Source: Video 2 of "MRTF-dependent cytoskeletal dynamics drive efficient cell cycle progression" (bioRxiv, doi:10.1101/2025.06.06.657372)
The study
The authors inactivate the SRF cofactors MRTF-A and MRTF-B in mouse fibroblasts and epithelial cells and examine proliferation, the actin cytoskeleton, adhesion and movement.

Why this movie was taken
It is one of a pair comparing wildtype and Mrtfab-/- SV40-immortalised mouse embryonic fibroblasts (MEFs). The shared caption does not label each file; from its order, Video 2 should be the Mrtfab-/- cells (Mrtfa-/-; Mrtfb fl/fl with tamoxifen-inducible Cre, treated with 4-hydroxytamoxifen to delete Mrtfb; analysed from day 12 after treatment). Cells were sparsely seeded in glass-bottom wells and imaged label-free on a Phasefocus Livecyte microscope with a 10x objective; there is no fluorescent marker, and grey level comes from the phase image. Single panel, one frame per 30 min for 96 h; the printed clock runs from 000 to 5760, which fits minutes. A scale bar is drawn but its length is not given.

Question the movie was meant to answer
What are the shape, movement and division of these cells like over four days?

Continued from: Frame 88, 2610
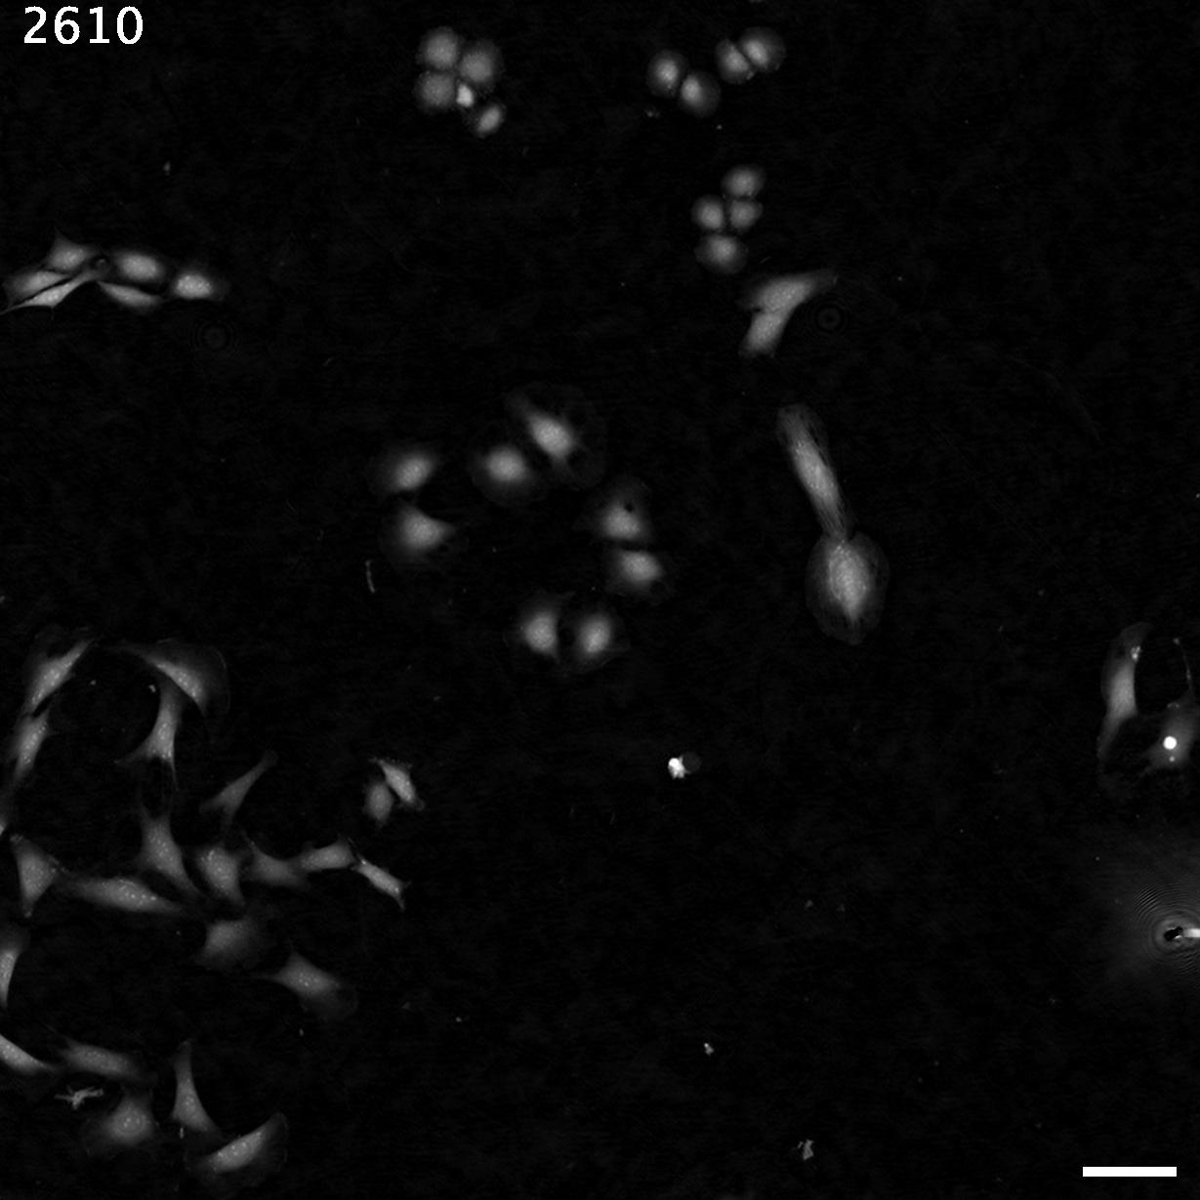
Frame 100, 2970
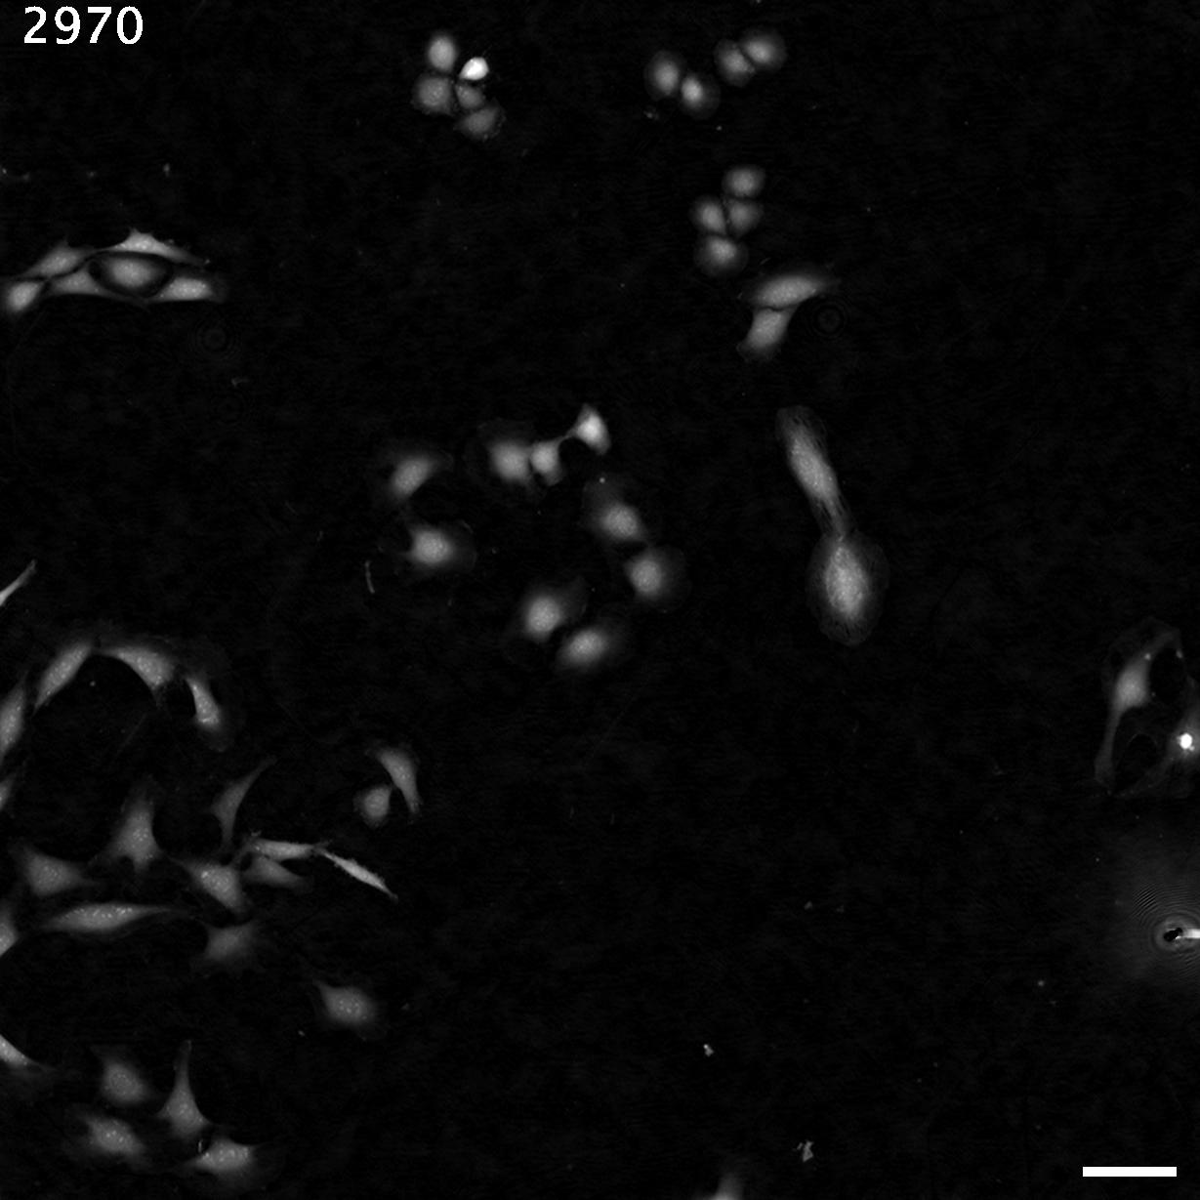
A mid-field cell that had not divided in the first 47 hours now does so. The upper member of the touching upper mid-field pair, broad and unpolarised from the start, was a sphere by 2820 and had cleaved by 2880. By 2970 its daughters were re-spreading with a thin link between them, one pressed against a neighbour. This is therefore a late first division, not a second round: its neighbours divided between 1200 and 1800, so cycle timing in the mid-field is very uneven. In the topmost clump, the two small bodies have re-spread in place, confirming that division; another member has just rounded, probably for mitosis, and the cell beside it is thickening.

The polarised cells still show no rounding, but they keep moving. One pulled its tail off the cell below within an hour, aligned with the crescent cell, and the two then slid apart, so adhesion turnover is active here. In the upper-left cluster, one bright cell crawls over its neighbours while others arch around a lens-shaped central cell, with cell number unchanged.

The bright body crossed the open area and left within about three hours, which supports drift.

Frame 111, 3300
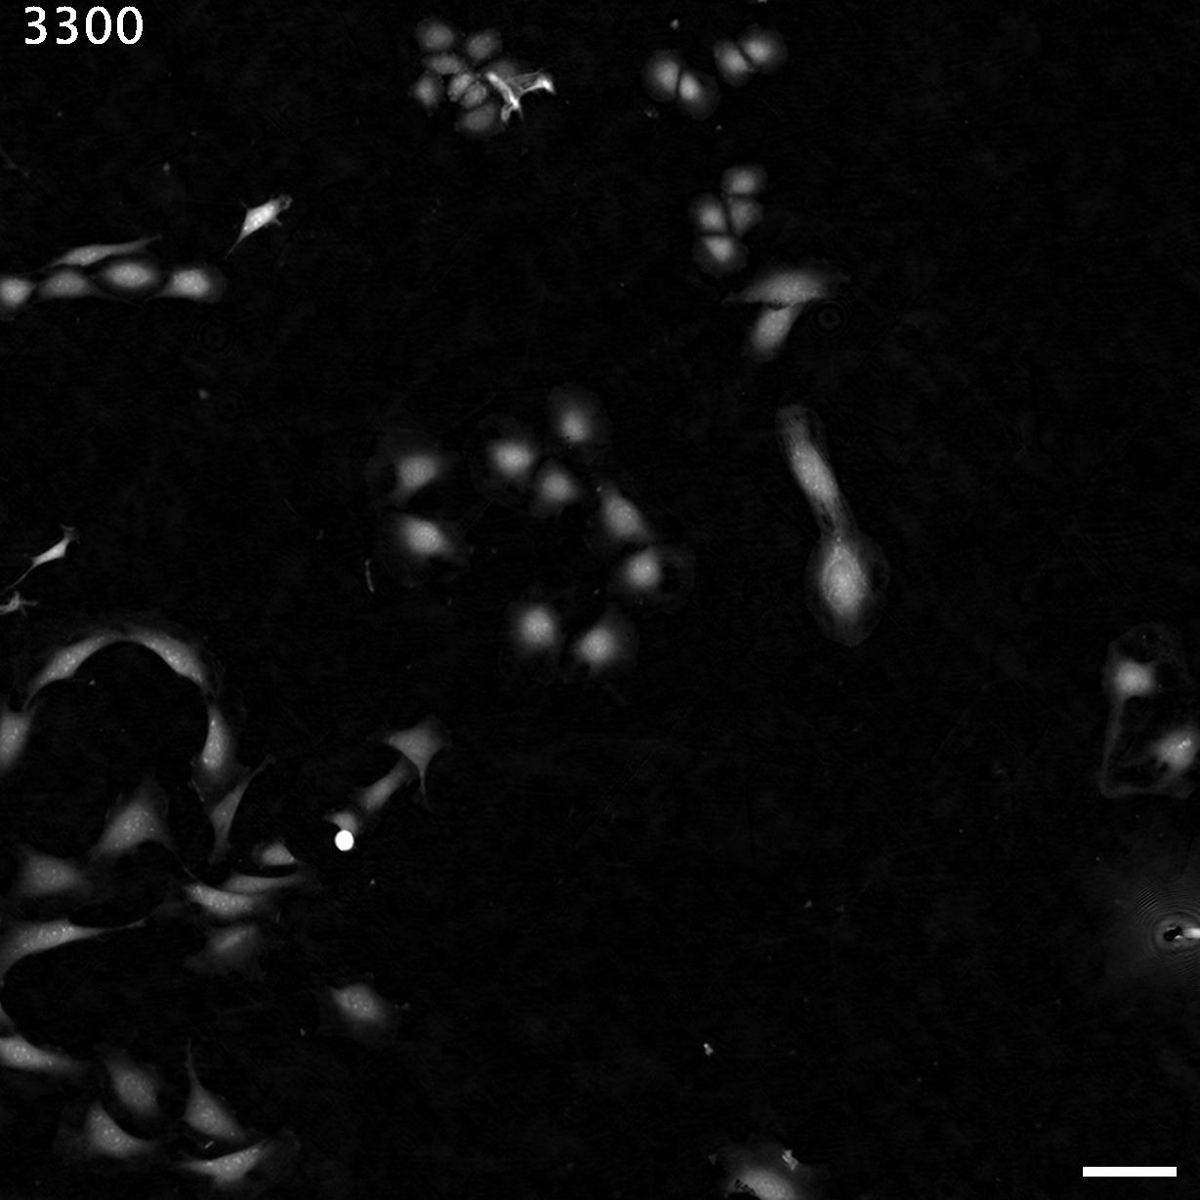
Mitosis resumes among the elongated cells, but in newcomers rather than in the long-established polarised ones. A slender cell at the group's edge thickened at 3090, was a sphere at 3120, had split by 3150 and its daughters were re-spreading by 3180–3240. Its aligned slender neighbour has now rounded too, beside one daughter. Both are the former lower pair of the compact clump, which I saw elongate and join this group, so these are probably their first divisions in about 52–55 h. Polarised shape therefore does not by itself mean fast cycling.

The topmost clump has gone from five to eight cells through three successive roundings, at 2970, 3000 and 3210. With the division near 2520, all four original members have now divided once, so compact, non-dispersing cells can complete mitosis, though only after 42–54 h of filming.

Loss of polarity recurs in the mid-field: the new daughters have lost their link and regained thick centres with thin skirts. By contrast, one upper-left cluster cell stretched away and pulled free by 3150, leaving five, and the compact pair beside the polarised group has elongated, so dispersal is possible in some cells. The branched body crossing above kept its shape while moving fast, which suits drifting debris.

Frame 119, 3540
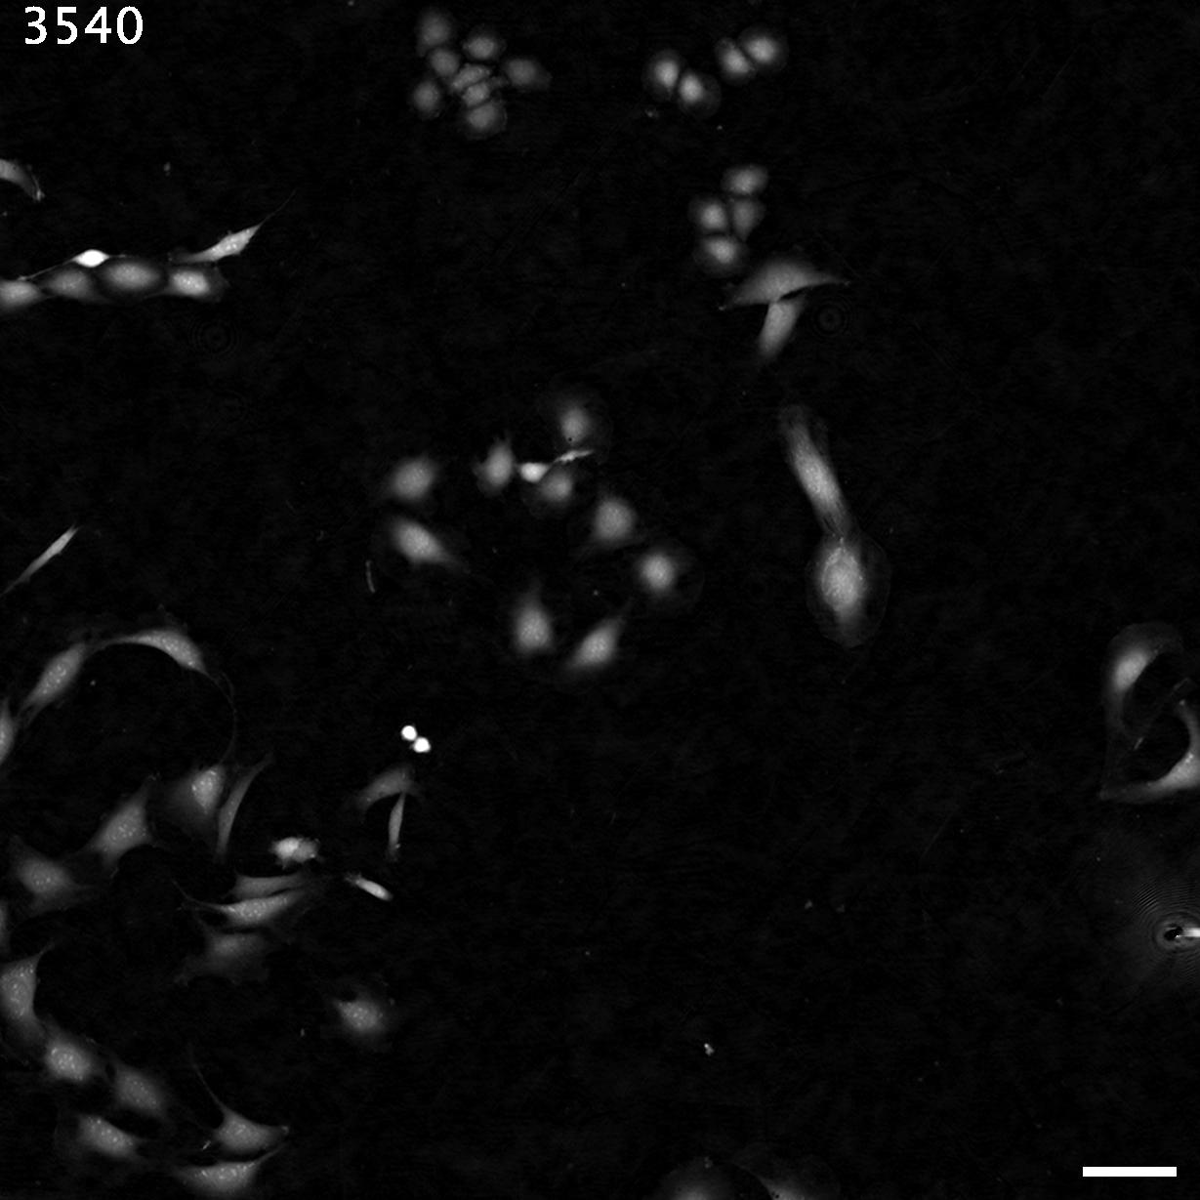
Mitosis now proceeds in both polarised and unpolarised cells. The sphere at the edge of the polarised group had split by 3330. Its daughters elongated in opposite directions, still linked, by 3390 and separated by 3540, so cleavage passes straight into polarised spreading. The triangular cell above them, which belonged to the once-compact pair, rounded by 3480 and is now two-lobed.

In the upper mid-field, the other member of the original touching pair was a sphere at 3450 and had cleaved by 3480. It had been present and undivided since the start, so this is its first division in about 57 h, some 10 h after its neighbour's. Cycle entry is thus slow and poorly synchronised even between cells that have stayed in contact. The branched body lying against this pair drifted in.

Movement still differs. One cell from the polarised arc slid inward, leaving a thin, curved strand, probably a retraction fibre, so it can release old adhesions. The mid-field cells have become more angular but barely moved.

The bright cell outside the upper-left cluster, probably the one that pulled free, has reattached, so its escape was temporary. The slender cluster cell has compacted, perhaps for mitosis.

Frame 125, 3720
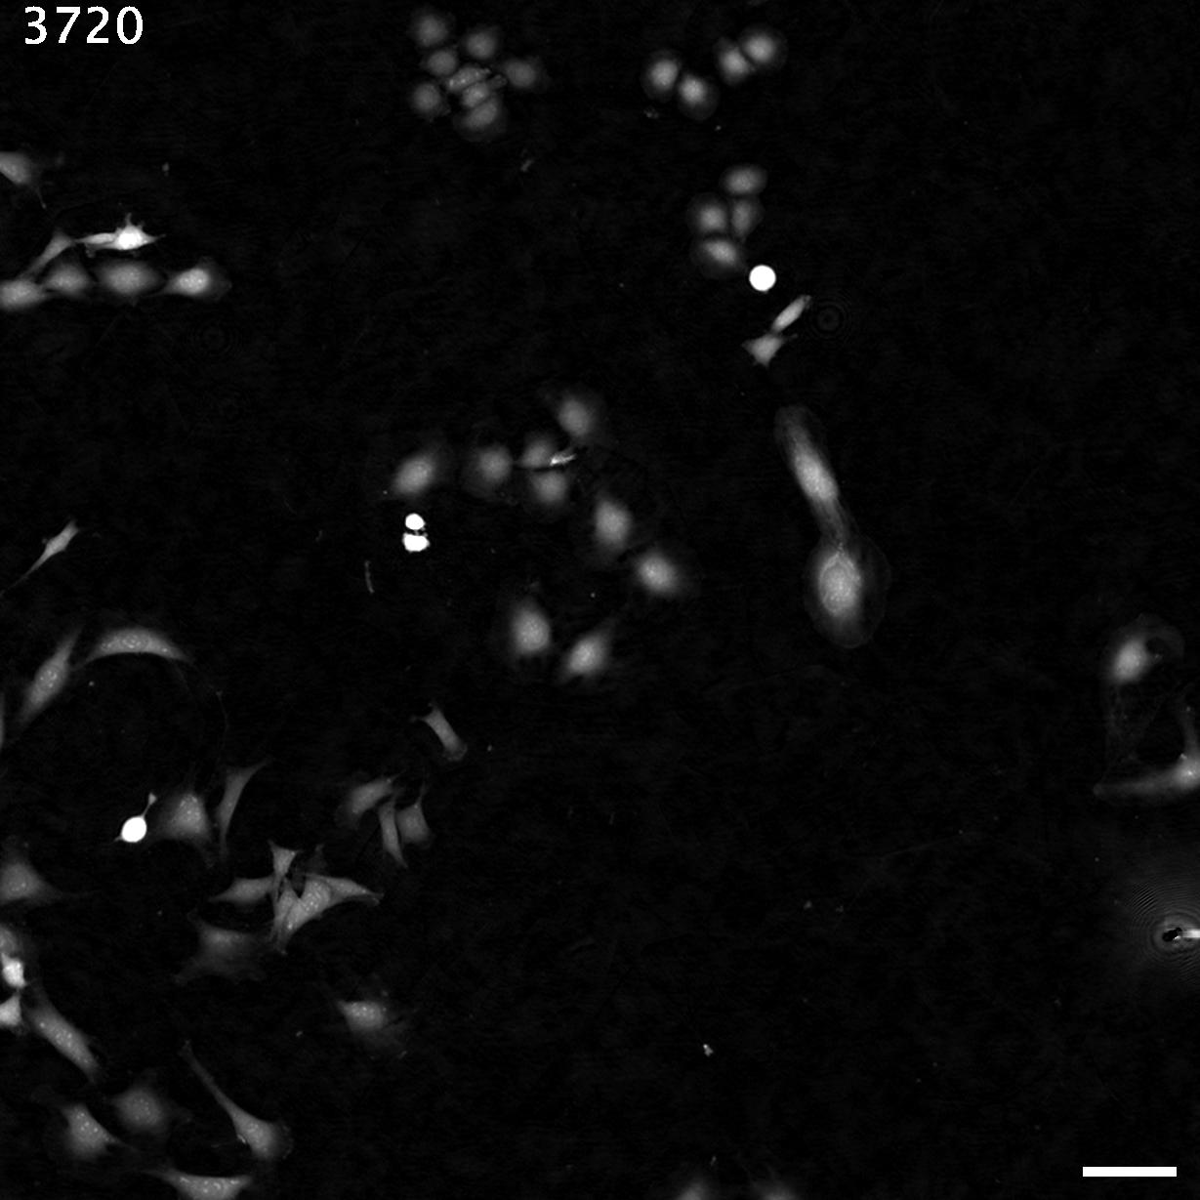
Mitosis is now frequent across the field, and these cells complete its shape changes quickly. Beneath the upper four-cell clump, the lower partner of the crescent cell was a sphere by 3600 and had split by 3660, and its daughters are already elongating. The crescent rounded by 3690, so the partners are out of step by about 90 min. If they are the two daughters of the bright cell that divided at 390, their cycles lasted about 54 h. The suspected mitosis in the upper-left cluster is confirmed, with two lobes at 3600 and re-spreading by 3630.

A mid-field cell with little polarity rounded by 3690 and is now cleaving. It was born near 1380, so this is the first second-round division in the mid-field, about 39 h after the first: poor travel and lost polarity slow but do not stop the cycle, or leave it unaffected in a slow lineage.

In the polarised group, a left-edge cell went from sphere to two re-spreading daughters within about 90 min. Another was still spread at 3690 but is now compact with a short tether, probably a retraction fibre, as expected if cortical tension rises while some adhesions persist.

The triangular cell's daughters re-spread by 3570, stayed joined by a thin strand, then separated by 3690. The lower one settled against neighbours, so polarised daughters do not always disperse.

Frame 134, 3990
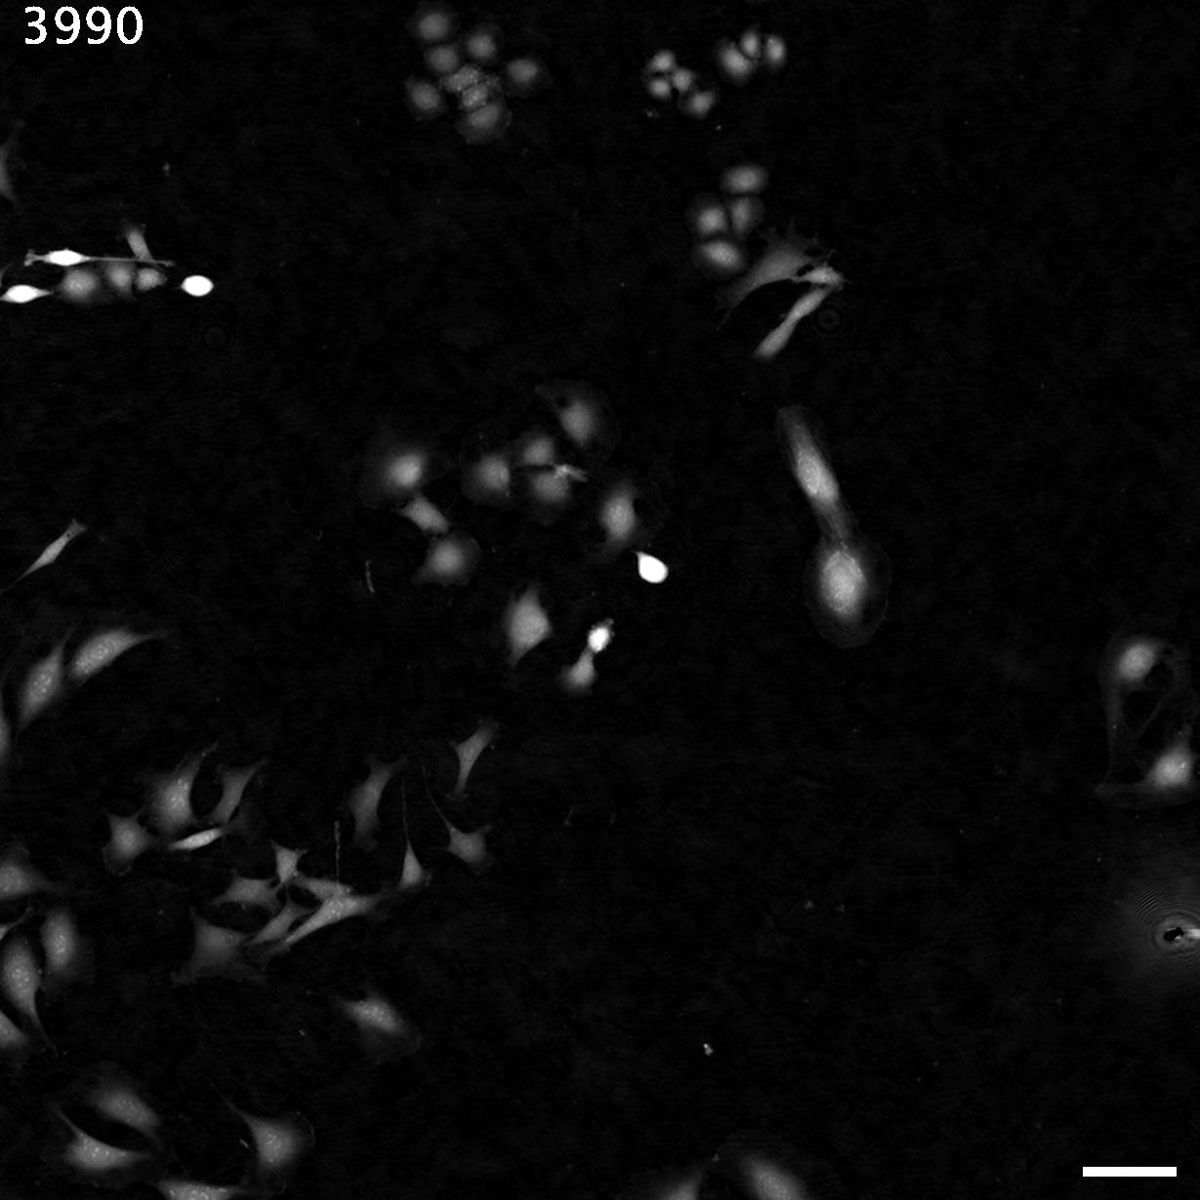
Division continues, now in near-synchronous bursts among compact cells. In the two pairs beside the topmost clump, three of four members rounded and cleaved between 3900 and 3960, giving seven small cells that remain packed together. None had divided before, so their first mitoses came after 65 h; common ancestry might explain the timing.

In the lower mid-field, one cell was a sphere by 3870, two-lobed at 3930–3960 and re-spreading by 3990. It was born near 1800, so its cycle lasted about 35 h. Another mid-field cell has just rounded. The crescent and the tethered polarised cell also divided, and their daughters quickly spread or elongated. Inside the upper-left cluster a cell condensed at 3840 and was two by 3930, and the outermost member is now a compact ellipse.

Among the polarised cells, front advance and rear release are now visibly uncoupled. Two cells crept away trailing very long, thin tails, while another pulled its tail in within about 30 min and then re-elongated. Old rear adhesions probably release unevenly, as weak contractility or slow adhesion turnover could cause. The large elongated pair neither moved nor divided.

